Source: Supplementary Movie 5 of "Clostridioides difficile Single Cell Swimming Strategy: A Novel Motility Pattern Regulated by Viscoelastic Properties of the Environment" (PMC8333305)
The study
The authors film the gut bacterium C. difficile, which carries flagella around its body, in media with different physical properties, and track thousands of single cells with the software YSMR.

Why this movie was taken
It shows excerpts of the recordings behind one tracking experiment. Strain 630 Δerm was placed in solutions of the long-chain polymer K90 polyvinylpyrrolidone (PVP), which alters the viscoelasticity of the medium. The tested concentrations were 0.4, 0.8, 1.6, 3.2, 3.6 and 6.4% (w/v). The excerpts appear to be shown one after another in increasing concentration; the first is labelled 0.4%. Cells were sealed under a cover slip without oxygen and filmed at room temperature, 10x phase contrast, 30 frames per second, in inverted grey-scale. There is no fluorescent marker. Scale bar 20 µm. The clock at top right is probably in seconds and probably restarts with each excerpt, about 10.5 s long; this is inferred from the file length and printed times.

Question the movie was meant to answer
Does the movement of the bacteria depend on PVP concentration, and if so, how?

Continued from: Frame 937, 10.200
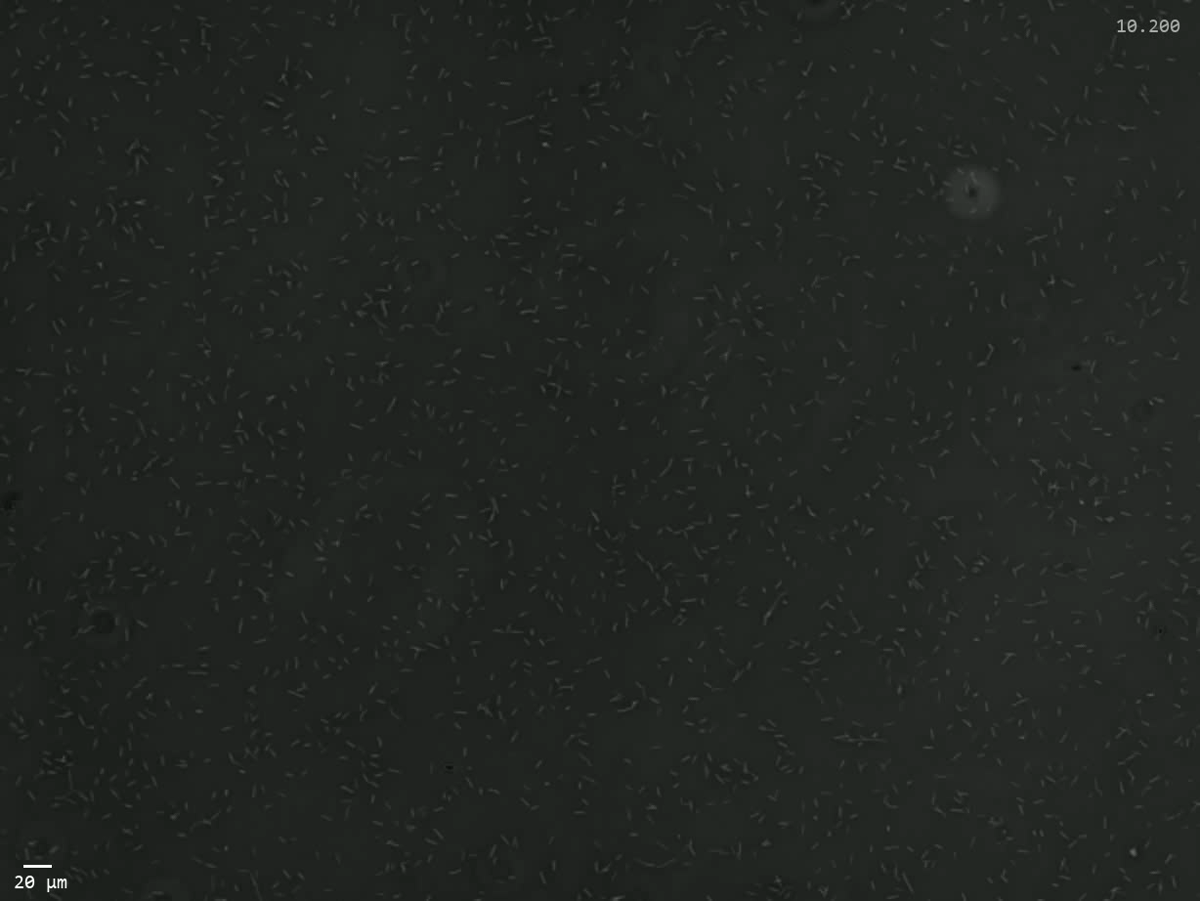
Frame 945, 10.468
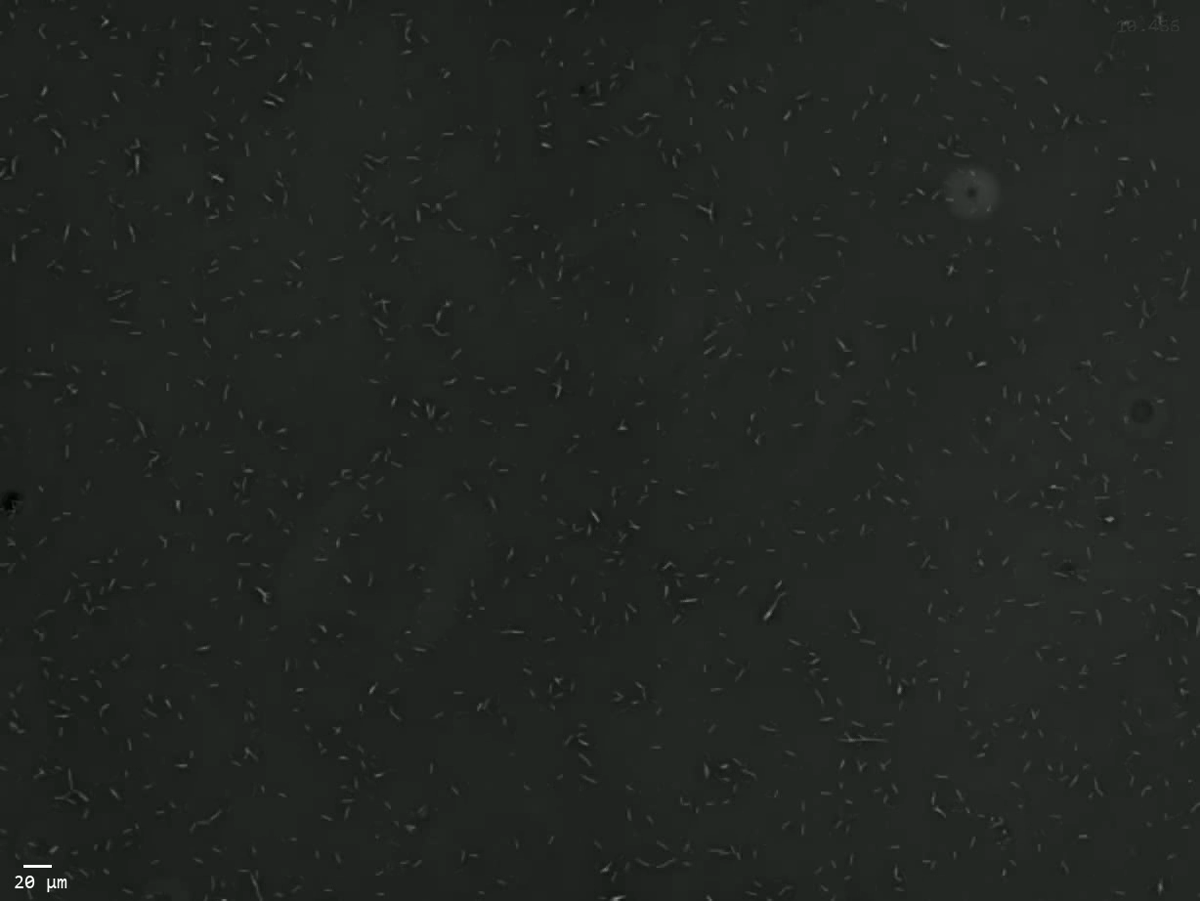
The population has been replaced rather than transformed: what remains is almost entirely the next sample, presumably 3.2% PVP. The apparent thinning comes from the 1.6% cells fading out, not from cells swimming off or lysing. The bacteria are still separate rods pointing in all directions. Small groups and angled pairs are scattered among them, so this dose causes no obvious mass clumping, although a few pairs may be joined daughters.

Many incoming rods, already faint at 10.2 s, keep the same place and angle. That does not show that they are stuck. In polymer this far above chain overlap, viscosity is probably around ten times that of water, and heat should move a rod only a fraction of a micrometre in about 0.27 s. Even a swimmer at 10 µm/s would advance less than a body length. A few rods seem to shift or turn, but the overlay makes those matches unsafe. Whether the entangled polymer aids thrust or merely adds drag needs a longer interval.

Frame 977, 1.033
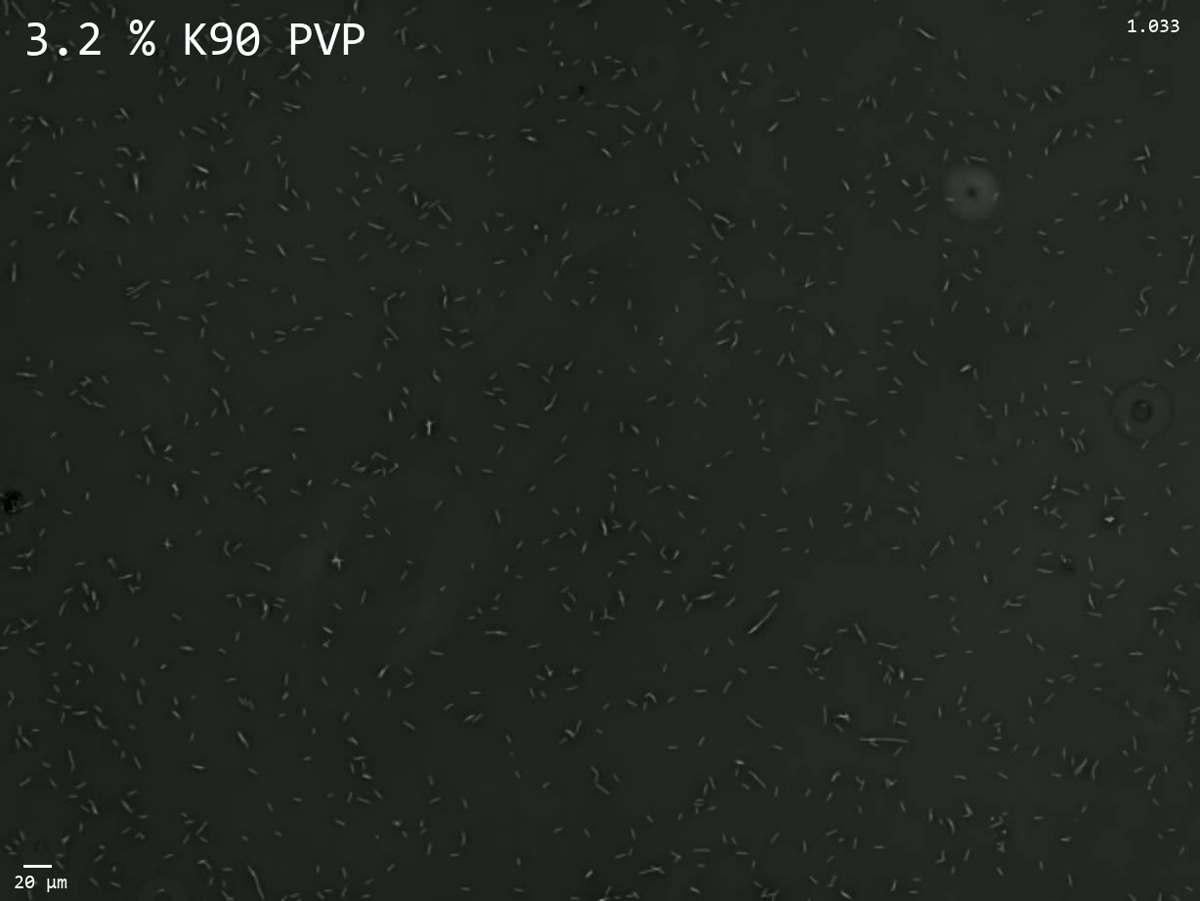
At 3.2% PVP, now confirmed by the label, nearly nine in ten bacteria are driving themselves forward without turning back. Over about 1 s the typical cell slides some 11 µm along its own axis, one and a half to two body lengths. Heat should move a rod well under a micrometre in that time in so viscous a medium, and the cells head different ways while debris beside them stays fixed, so bulk flow cannot explain it. Nearby groups change shape progressively, in keeping with steady travel.

The regular backing-up of the thinner solutions is absent. Rotating flagella are therefore probably held in one pushing arrangement, most likely a bundle behind the cell. Entangled chains may help filaments stay bundled, cut slip or damp wobble; in *E. coli*, polymer viscosity suppresses tumbles while elasticity reduces wobble and raises speed (PMC4938119). The filaments here are unseen and these explanations cannot be separated. About one cell in twenty keeps its place, probably held at the glass or idle. Whether the movers sustain long runs needs more time.

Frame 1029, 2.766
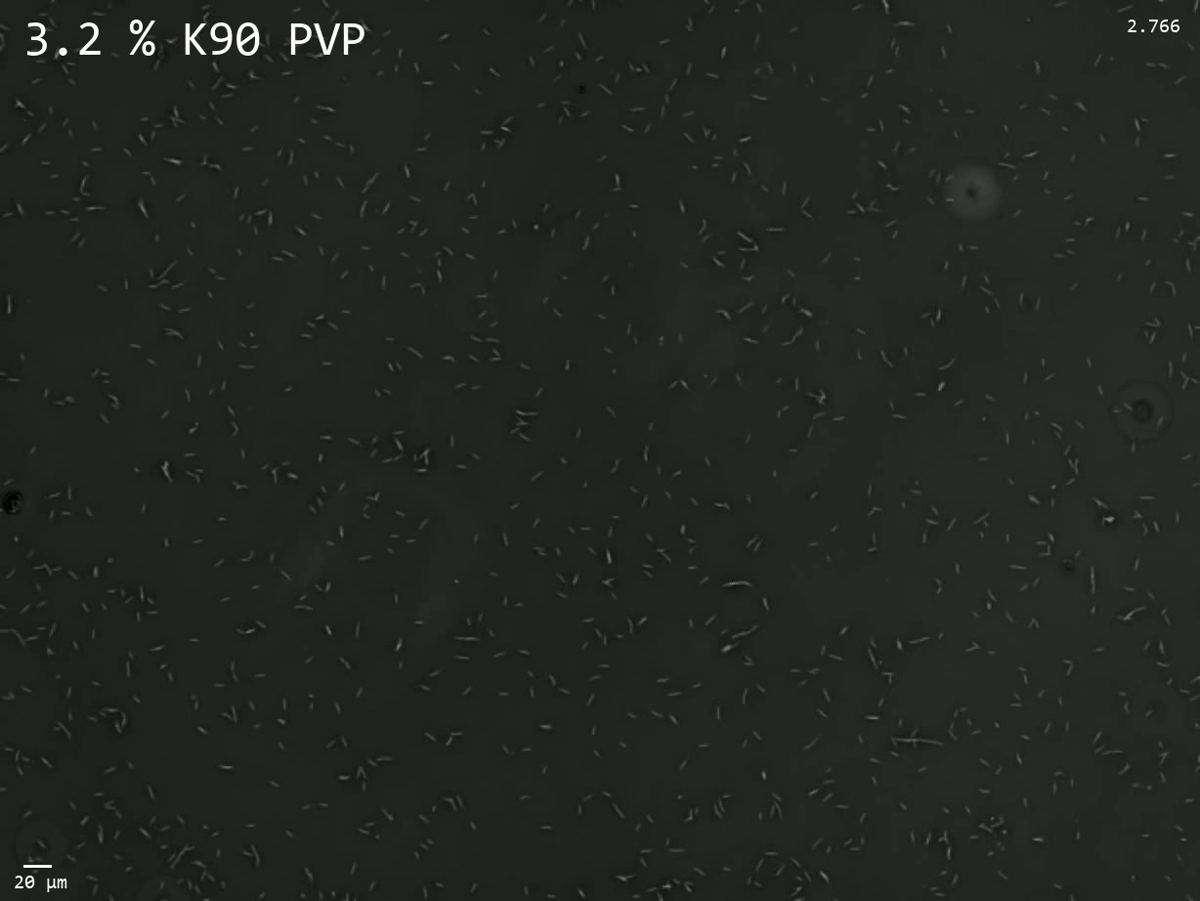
At 3.2% PVP, the bacteria are swimming in sustained runs, which settles the question left open by the last note. Close to nine in ten travel at more than 5 µm/s, and the typical mover makes about 10.5 µm/s. One rod glides along its own axis by about 20 µm in 1.7 s, with similar steps throughout. This is far beyond thermal motion, and the different headings rule out bulk flow.

The close-up neighbourhood is almost wholly rearranged around fixed specks, with only about one cell in twenty staying put. Groups form and disperse as paths cross, so most contacts are passing encounters.

The cells no longer back up at intervals, as they did in the thinner solutions. Their pace is only moderately higher than the speed reached within a stroke there; the great gain in headway comes from keeping one direction. That points to flagellar bundles that now hold together, or motors that now seldom switch. Entangled PVP may stabilise bundles, reduce slip or damp body wobble.

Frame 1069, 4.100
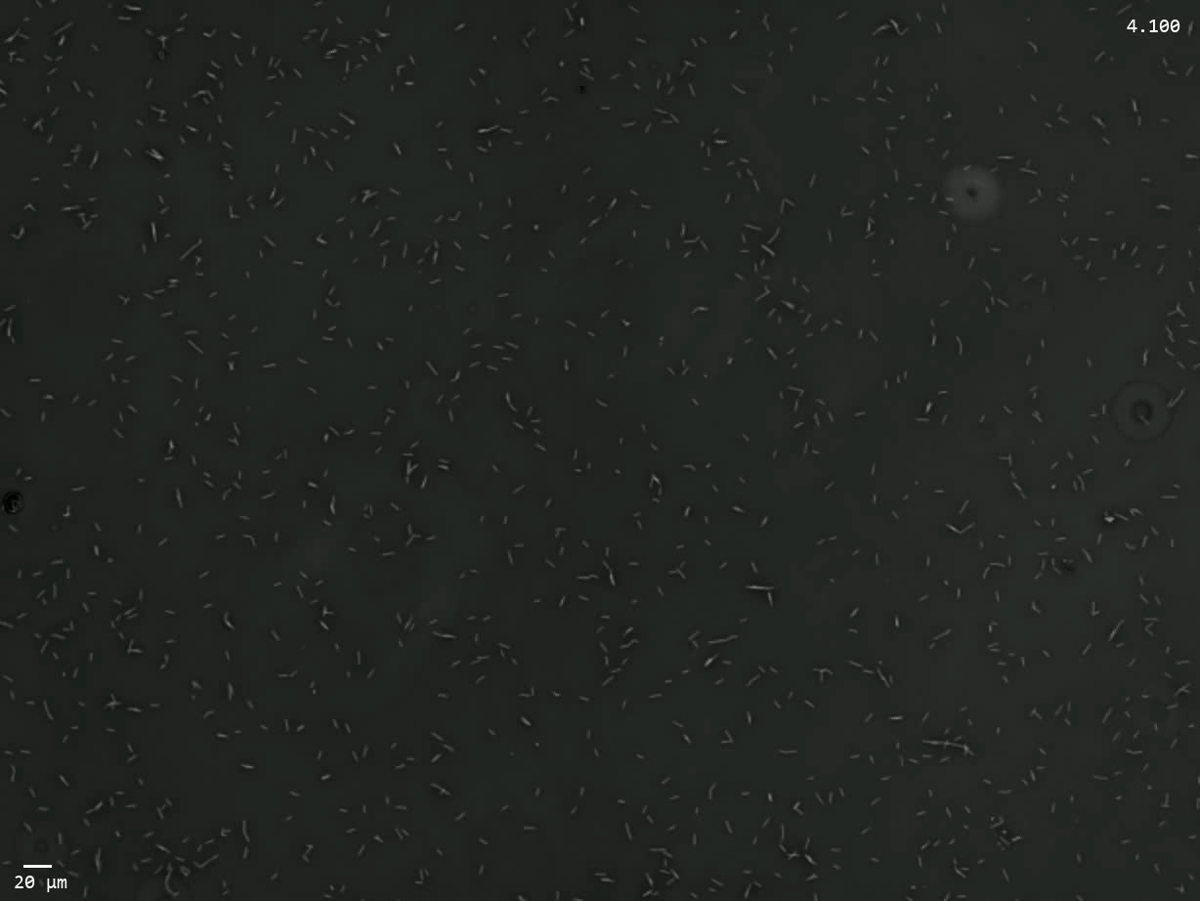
At 3.2% PVP the bacteria keep swimming at the pace of the last interval, so propulsion here is sustained rather than a brief burst. In the close-up, some of the quicker rods advance about 15-17 µm in 1.3 s, against about 14 µm for the typical swimmer, and each moves along its own axis. One glides past the bright debris while the debris stays fixed, and another heads off at a clearly different angle. Most hold their heading or curve only gently, while roughly a quarter follow noticeable arcs, perhaps because they swim close to the glass. Hardly any back up, so the bundles probably stay intact.

A long, thin chain or filamentous cell, around 35 µm, travels lengthwise at about 14 µm/s, somewhat faster than most short rods. In peritrichous bacteria a longer body usually carries more flagella, so thrust probably grows along with drag and length costs no speed. If this is a chain, its cells must be pushing the same way.

Cells meet, cross and separate without accumulating, so the polymer is not gluing them together. Whether it mainly steadies bundles or cuts slip remains open.

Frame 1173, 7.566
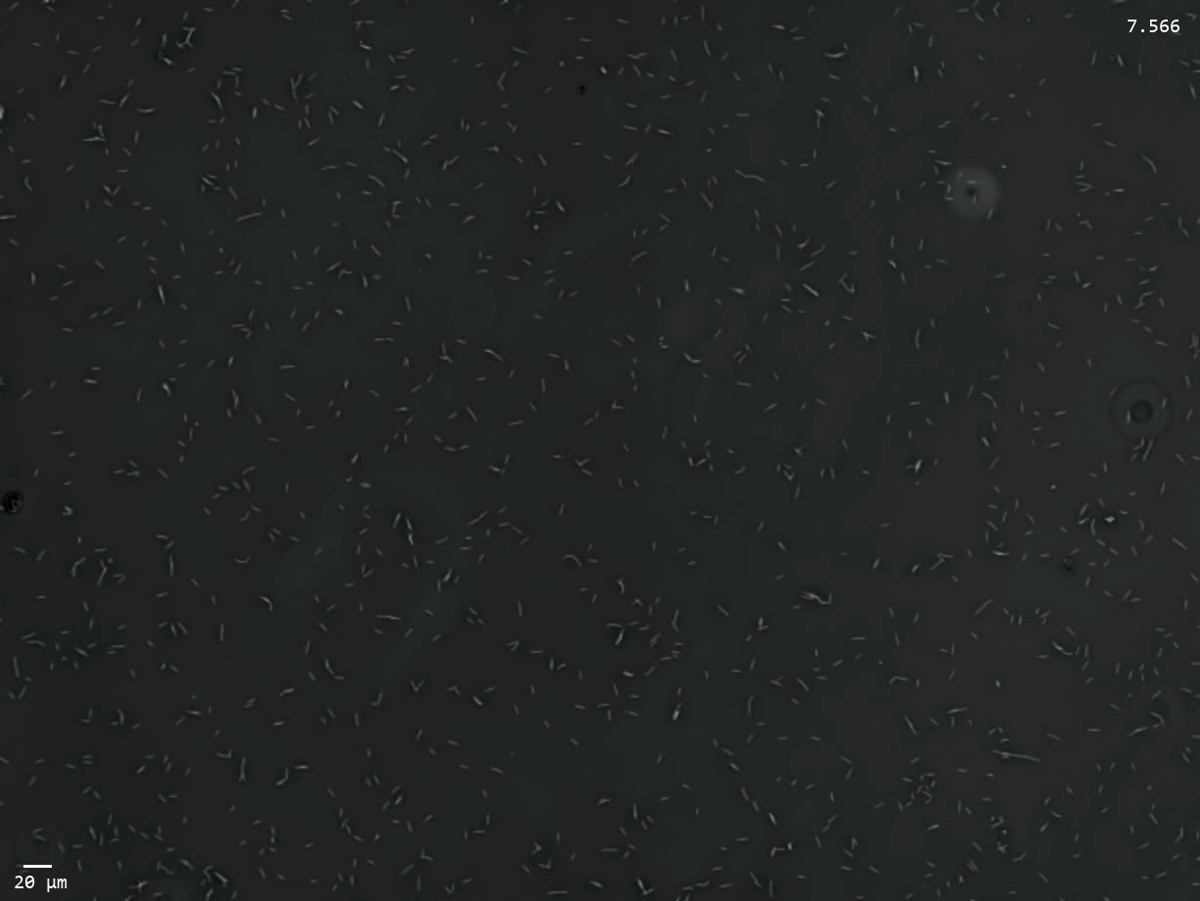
At 3.2% PVP the bacteria keep swimming with no visible slowing, so their motors are still supplied with ion-motive force 7.5 s into the recording. As an anaerobe, *C. difficile* presumably maintains it through fermentation, including that of amino acids; proline and cysteine matter most for its swimming speed (PMC10098170). The clearest evidence is the long filament or chain, which advances lengthwise by about 47 µm in 3.5 s, roughly 13-14 µm/s, with no reversal. This strengthens the idea that length costs no speed here. Its straight path says less about bundle stability, because so long a body in thick fluid can hardly be turned by heat or by a brief loss of bundling.

Short rods steer less rigidly: some follow arcs, and a few close a full loop about 15-20 µm across. In other bacteria, circling is typical of cells swimming beside a surface, which may be the cause here. Around the fixed debris, nearly every neighbour has been replaced, yet the cells remain dispersed. Encounters are therefore still mostly transient, and nothing suggests gathering toward an attractant.

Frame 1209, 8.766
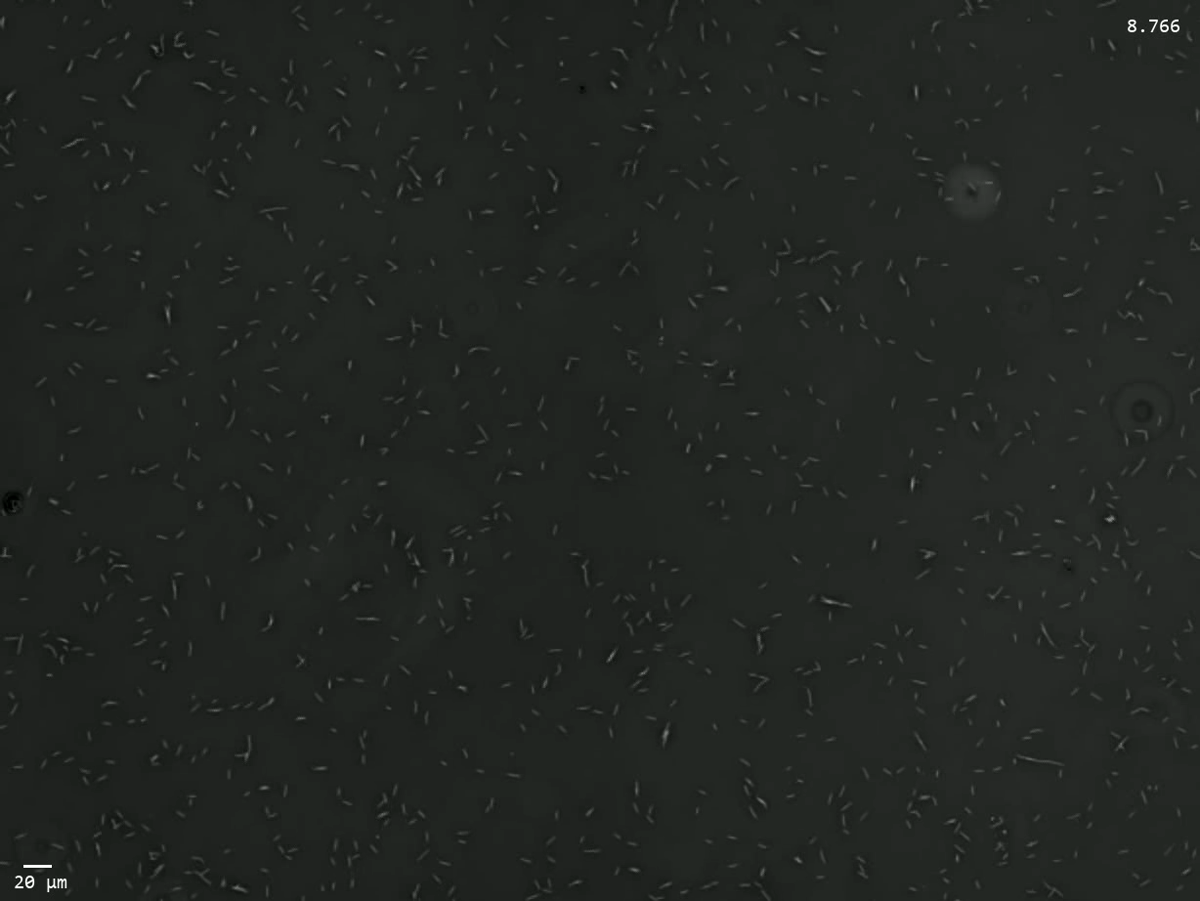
At 3.2% PVP, the bacteria keep swimming steadily, with no stall or reversal in the cells that can be followed. Over 1.2 s the long filament or chain slides about 16 µm. An upright rod advances along its axis by 12-13 µm, and a horizontal chain left of the bright debris by roughly 14 µm. Their speeds, about 10-14 µm/s, are similar across very different lengths, which again fits thrust rising along with drag.

Some cells travel together. A bright, kinked group moves about 10-13 µm as one unit and straightens on the way, so its members are probably flexibly joined daughters or adhering cells whose flagella push the same way. A long tilted rod and a shorter neighbour also advance about 13-15 µm side by side. This qualifies my description of encounters as mostly transient, although hydrodynamic attraction or chance parallel headings could explain the second pair. One curved cell may be following an arc, but that match is tentative.

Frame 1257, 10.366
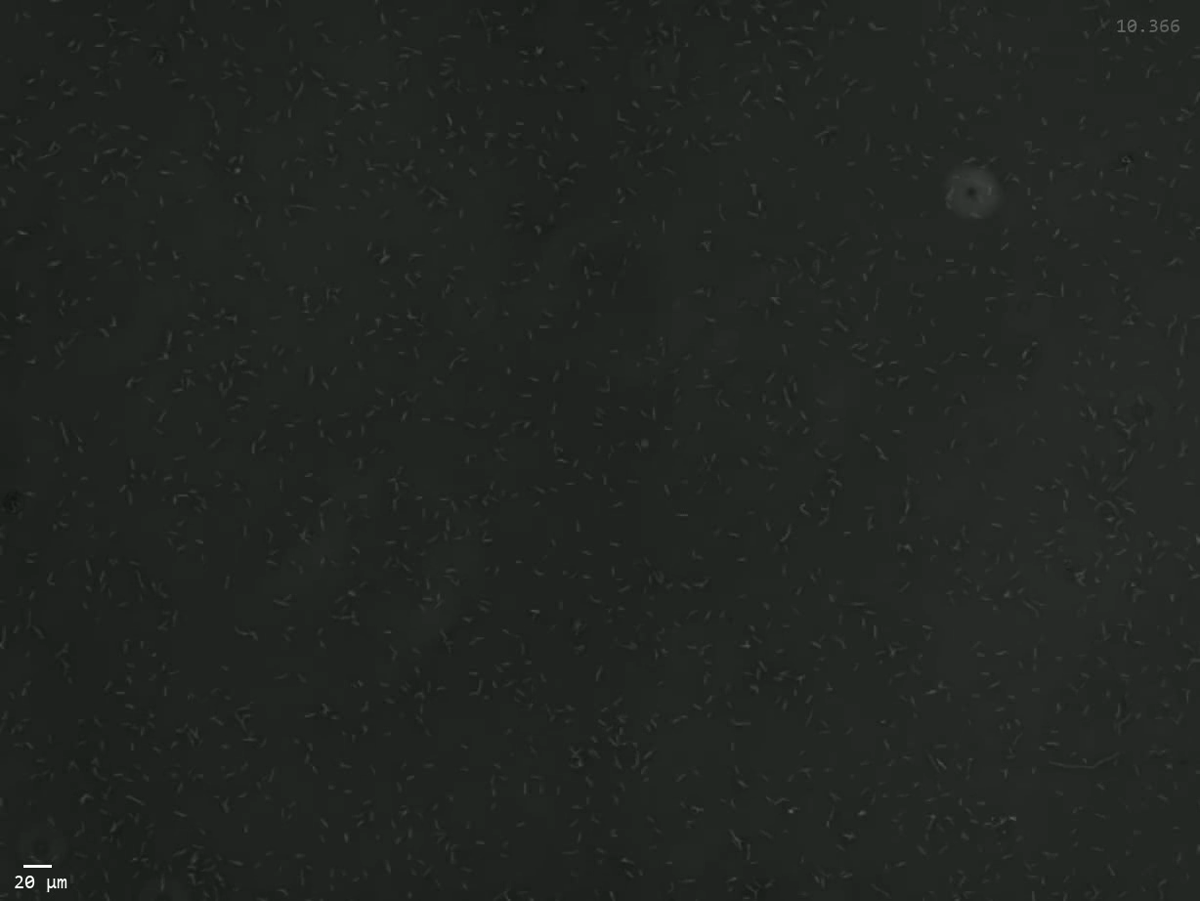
At 3.2% PVP the bacteria are still swimming at full pace when the excerpt ends, so nearly 10 s of recording shows no sign that their motors are running down. Over the 1.3 s before the fade takes hold, a long rod or chain glides about 19 µm along its own axis in nearly equal steps. A bright upright rod covers roughly 14 µm, and the kinked group about 16 µm with only a slight turn. At 11-14 µm/s on different headings, they again point to continuous flagellar thrust rather than flow.

Some rods above these movers draw into a tangled-looking cluster that lasts about a second. Converging paths probably explain this, although brief adhesion is possible.

At 10.4 s the crowd of faint, short rods is a cross-fade into the next sample, presumably 3.6% PVP, not division or shortening. Whether this small added dose preserves propulsion or lets drag begin to win cannot yet be judged.

